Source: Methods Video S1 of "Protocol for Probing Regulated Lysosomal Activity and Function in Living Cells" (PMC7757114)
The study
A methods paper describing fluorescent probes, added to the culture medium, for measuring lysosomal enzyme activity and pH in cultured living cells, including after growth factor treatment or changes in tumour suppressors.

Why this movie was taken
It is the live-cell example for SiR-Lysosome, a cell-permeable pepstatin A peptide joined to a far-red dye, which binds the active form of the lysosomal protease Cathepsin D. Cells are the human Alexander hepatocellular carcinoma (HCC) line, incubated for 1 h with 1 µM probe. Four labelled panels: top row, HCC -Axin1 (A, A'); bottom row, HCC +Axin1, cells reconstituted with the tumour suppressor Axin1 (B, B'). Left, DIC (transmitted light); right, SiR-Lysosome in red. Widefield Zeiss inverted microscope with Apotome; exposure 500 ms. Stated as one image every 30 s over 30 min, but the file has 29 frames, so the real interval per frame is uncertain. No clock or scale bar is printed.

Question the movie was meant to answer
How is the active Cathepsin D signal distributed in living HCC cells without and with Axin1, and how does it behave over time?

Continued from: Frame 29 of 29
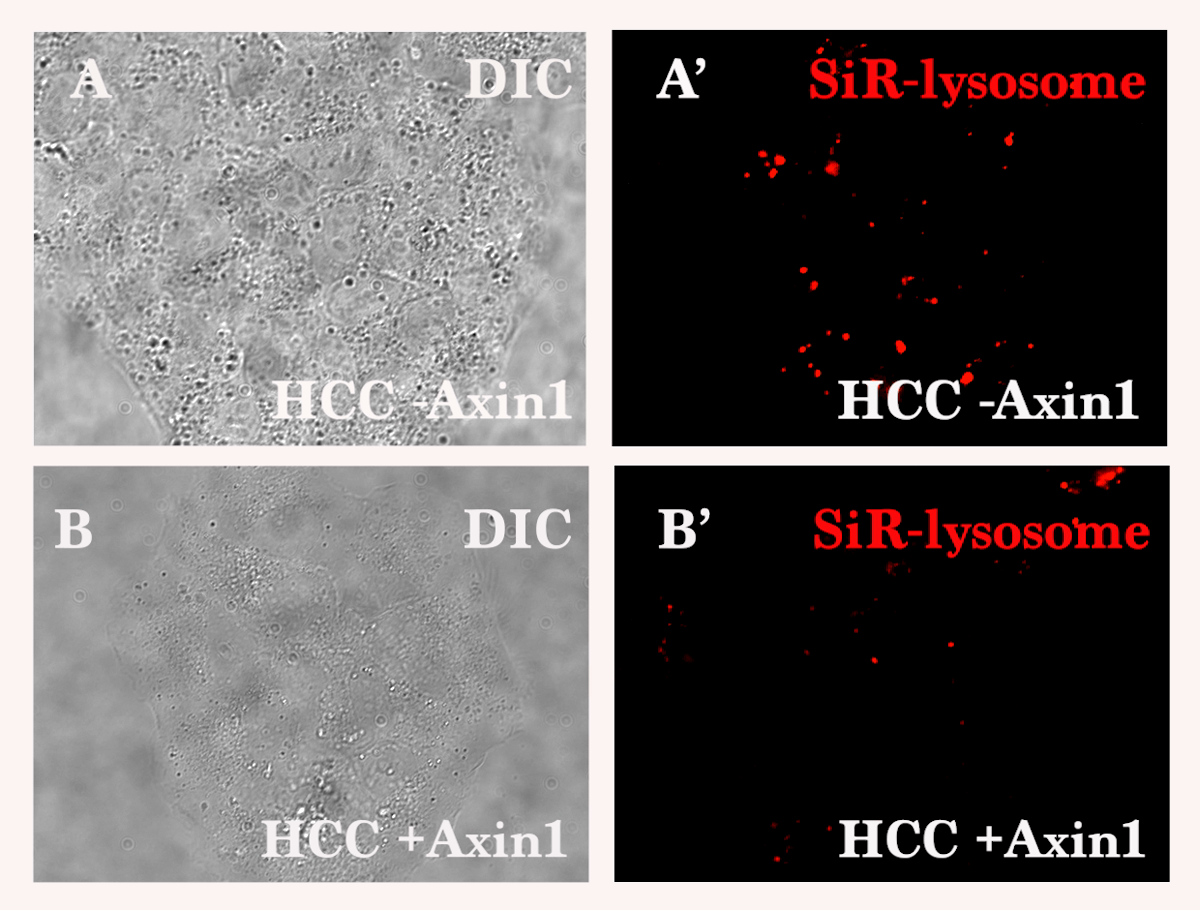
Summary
Cathepsin D matures in acidic endolysosomes, where the pepstatin A probe binds its active site. SiR-Lysosome therefore maps the binding-competent enzyme rather than its cutting rate. In other work, Axin mutations increase macropinocytosis (PMC9144176), and GSK3 inhibition makes lysosomal compartments accumulate (PMC11139033).

The populations already differ at frame 1: cells without Axin1 hold many bright bodies, while reconstituted cells show sparse, faint puncta. Times are given as frames because the interval is uncertain. Lysosomes then mostly shuffle locally. Without Axin1, close neighbours separate in opposite directions by frame 7, probably pulled by motors; the upper-left row regroups by frame 18, merges into a clump in the bright frames 22 and 26, and reopens each time. With Axin1, the field-edge group condenses at frame 14, spreads, and is a large bright body from frame 20. Five immobile specks lie over the same dust rings in both fields and are not lysosomes. They brighten and dim with the label, as at frames 10, 11 and 26, so these swings are changes in detection. No sustained gain or loss of active enzyme is established.

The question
Partly answered. Without Axin1, active Cathepsin D sits in about 40 puncta and large bodies per frame, spread through much of the colony but nearly absent from the cells along its left side. With Axin1, it is confined to some 10 to 25 mostly faint puncta, apart from one bright field-edge group. The contrast lasts from frame 1 to 29. It holds in frames 2–9, when the immobile specks are equally bright in both fields, so display or illumination alone does not explain it; frame 1 probably exaggerates it. Over time, the label stays in discrete organelles that regroup reversibly (frames 5–7, 14–20, 26–29).

The movie does not establish that Axin1 causes the difference: there is one field per condition, and probe uptake may differ. Unsteady detection and clipped bright bodies limit any reading of enzyme dynamics, and probe occupancy does not measure proteolysis.

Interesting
1. Without Axin1, the upper-left lysosomes pack and separate without merging visibly. Tethering, such as the contacts with endoplasmic reticulum known to restrain endolysosomes (PMC8316374), or shared microtubule tracks could hold them together. I am fairly confident that members change position, but part of the merging is brightness, and the mechanism is unknown. Fast confocal stacks with LAMP1 and microtubule labels, with and without nocodazole, would test it.

2. Many refractile vesicles carry no detectable label, including the rearranging clump at the left edge (frames 4 and 28). They could be lipid droplets or macropinosomes with little mature enzyme. The mismatch is moderately certain, since depth could hide label and the cells around that clump are also nearly unlabelled. BODIPY, fluorescent dextran and a pH probe would identify them.

3. The brightest group in the Axin1 field lies beyond the focused cell margin; dust rings seen in both channels confirm the panel alignment. From frame 20 it is about twice as bright as earlier, although detection rises too. It could belong to a neighbouring cell with little Axin1, or to adherent debris. I am fairly confident of its position but not its identity. A wider field, a membrane marker and Axin1 immunostaining of the same cells would decide.

